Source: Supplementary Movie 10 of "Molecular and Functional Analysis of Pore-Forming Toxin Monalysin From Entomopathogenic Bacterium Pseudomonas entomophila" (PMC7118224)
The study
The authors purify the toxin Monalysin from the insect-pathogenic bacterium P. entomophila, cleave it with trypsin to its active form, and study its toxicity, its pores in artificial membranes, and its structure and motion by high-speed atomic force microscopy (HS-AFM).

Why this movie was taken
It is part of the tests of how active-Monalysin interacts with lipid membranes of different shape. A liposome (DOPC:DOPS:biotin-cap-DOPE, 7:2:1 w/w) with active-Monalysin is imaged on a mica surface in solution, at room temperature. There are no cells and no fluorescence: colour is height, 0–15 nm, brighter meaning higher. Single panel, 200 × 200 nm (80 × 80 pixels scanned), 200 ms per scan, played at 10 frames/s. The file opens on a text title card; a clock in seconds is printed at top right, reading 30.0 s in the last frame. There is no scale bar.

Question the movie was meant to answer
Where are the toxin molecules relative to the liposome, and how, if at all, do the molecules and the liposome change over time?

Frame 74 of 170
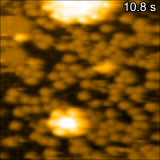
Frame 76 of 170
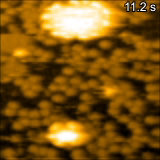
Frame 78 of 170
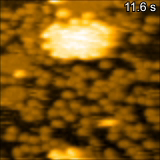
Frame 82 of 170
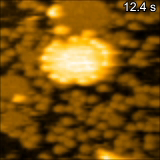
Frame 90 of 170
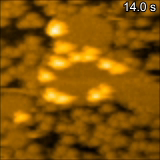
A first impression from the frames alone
Rim beads appear to rearrange in the last second before rupture. The two bright beads flanking the notch are recognisable at many times up to 12.6 s. At 13.4 s, just before the 13.6 s rupture scan, the notch is gone. The brightest bead now lies nearer the end of the liposome opposite the later spill, offset by roughly one bead spacing (about 10 nm by eye), and the bead highlights differ. The 14.0 s pattern, with beads near that end and a bead-free middle, looks closer to 13.4 s than to 12.6 s. My notes called the ring ordered until failure, so this would be a precursor. Bead displacement could open a weak stretch, or lipid tearing could already be moving the beads. The scanned area was shifting, so distortion is a serious alternative.

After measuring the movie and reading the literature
Toxin ring shifts locally just before liposome bursts
In the one liposome filmed, a stretch of its ring of toxin particles that had looked the same in all 28 comparable earlier scans rearranged within the last 0.6 seconds before the liposome burst, but whether this helped cause the burst is untested.

What cannot be tested comes first. There is one liposome and one rupture, no force series, no toxin-free liposome and no second liposome movie. Cause is therefore open, and the claim covers this liposome only.

The liposome is a flattened disc ringed by bright beads, which the authors identify as inserted active-Monalysin. The first reader saw beads on the lower rim rearrange just before rupture and feared that moving the scan window had distorted the picture.

The rearrangement is real. In 28 of 28 earlier scans with a nearly still window, the bead right of the lower notch lies 40-42 px from the left edge. In scan 87 (13.4 s) it has gone from its rim position, leaving an inner shoulder, and a bead sits in the former notch, about 10 px away. Comparing scans up to three apart, this stretch never shifted by 4 px in 57 earlier pairs (maximum 1.4 px), but shifted 7.3 px between scans 84 and 87. Elsewhere on the rim, large apparent shifts were rare: 2 of 399 comparisons over seven windows, both on the blurred right side.

The rupture scan gives an independent check. Its lower rows match scan 87 and its upper rows match scan 89, so the tip scanned upward and recorded the lower rim once more before failure. The beads are where scan 87 put them. Neighbouring substrate and the side and top rims stay in register, and isolated particles show no tip change through scan 87.

Some measurements limit this. Scan 85 alone lies within earlier scatter. The brightest bead did not move; it brightened in place, to a level seen once at the start. Whether a bead hopped, merged or was lost is unresolved.

A link with failure is inferred. The bead-free gap grows from 12.5 to 26 nm before rupture and is about 40 nm afterwards. Against that, one event landing in the last three of 31 still scans is roughly a one-in-ten chance, the case was chosen by eye, and the new bilayer appears mainly to the right rather than below the gap. I give the link 0.6. Imaging force is known to deform vesicles and deep indentation can rupture them, so the tip may be responsible.

The paper's text and legends report rim location, rupture at 13.6 s and later diffusion, but no earlier change. Supplementary Figure 9A could not be opened in two attempts. Ten abstract searches found no report of ring rearrangement before rupture, which is weak evidence of novelty.

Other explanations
(a) Scan distortion: a large window move comes just before scan 84, but scans 84-87 are nearly still and other rim windows stay within 2 px of the liposome median over the same interval, apart from the adjoining lower-right window (5.1 px, same change). Probability 0.02. (b) Tip change: isolated particles keep similar height and footprint through scan 87, footprints grow only at scans 88-89, and other rims are unchanged; the streak glitch in scan 85 was recorded after the lower rim. Probability 0.03. (c) Noise: would explain scan 85 alone, not scan 87 repeated in 88. Probability 0.02. (d) Real but coincidental rearrangement: beads move on the flat membrane later (8% of steps over 8 nm, an upper bound because lost detections count). Probability 0.33. (e) Identity of the move: either bead 83 went left to 72 and beads 56 and 63 merged, or bead 63 went right through 66 to 72 and bead 83 faded or was lost. Peak positions slightly favour the second, unresolved at 200 ms per scan.

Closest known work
Nearest: PMC7118224 (source, opened): same liposome; reports rim location, rupture at 13.6 s and diffusion afterwards. What is left as new is the local change of the ring in the scans before rupture. PMC7396484 (opened by keyword): AFM protocol for vesicles; imaging force deforms soft vesicles and deep indentation can rupture them, which supports the tip rival; no toxin ring in the passages read. PMC9097520 (opened by keyword): giant vesicles adsorbed on glass or PDMS rupture under adhesion-raised tension; no protein ring. PMC9023468 (opened by keyword): HS-AFM of small vesicles spreading on a support before protein is studied. PMC4841516 (opened by keyword; one methods passage and the abstract): HS-AFM of listeriolysin O damage on model membranes. PMC9884259 and PMC5780043: abstracts only, different systems.

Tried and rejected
Angle-based rim kymograph and its bead-loss test: bead near 80 deg fails the tolerant test only in scan 87, but other beads fail singly in moving-window or glitch scans and faint top/right beads fail irregularly, so the nearly still scans replace it as main evidence. Lower-contour displacement was confused by moving-window scans. Area and brightness showed no precursor. Counting beads across rupture cannot tell loss from merging. New-bilayer map did not place the spill at the gap. Post-rupture steps are only a rough mobility estimate. Literature: ten queries of open-access titles and abstracts, so absence is weak evidence.

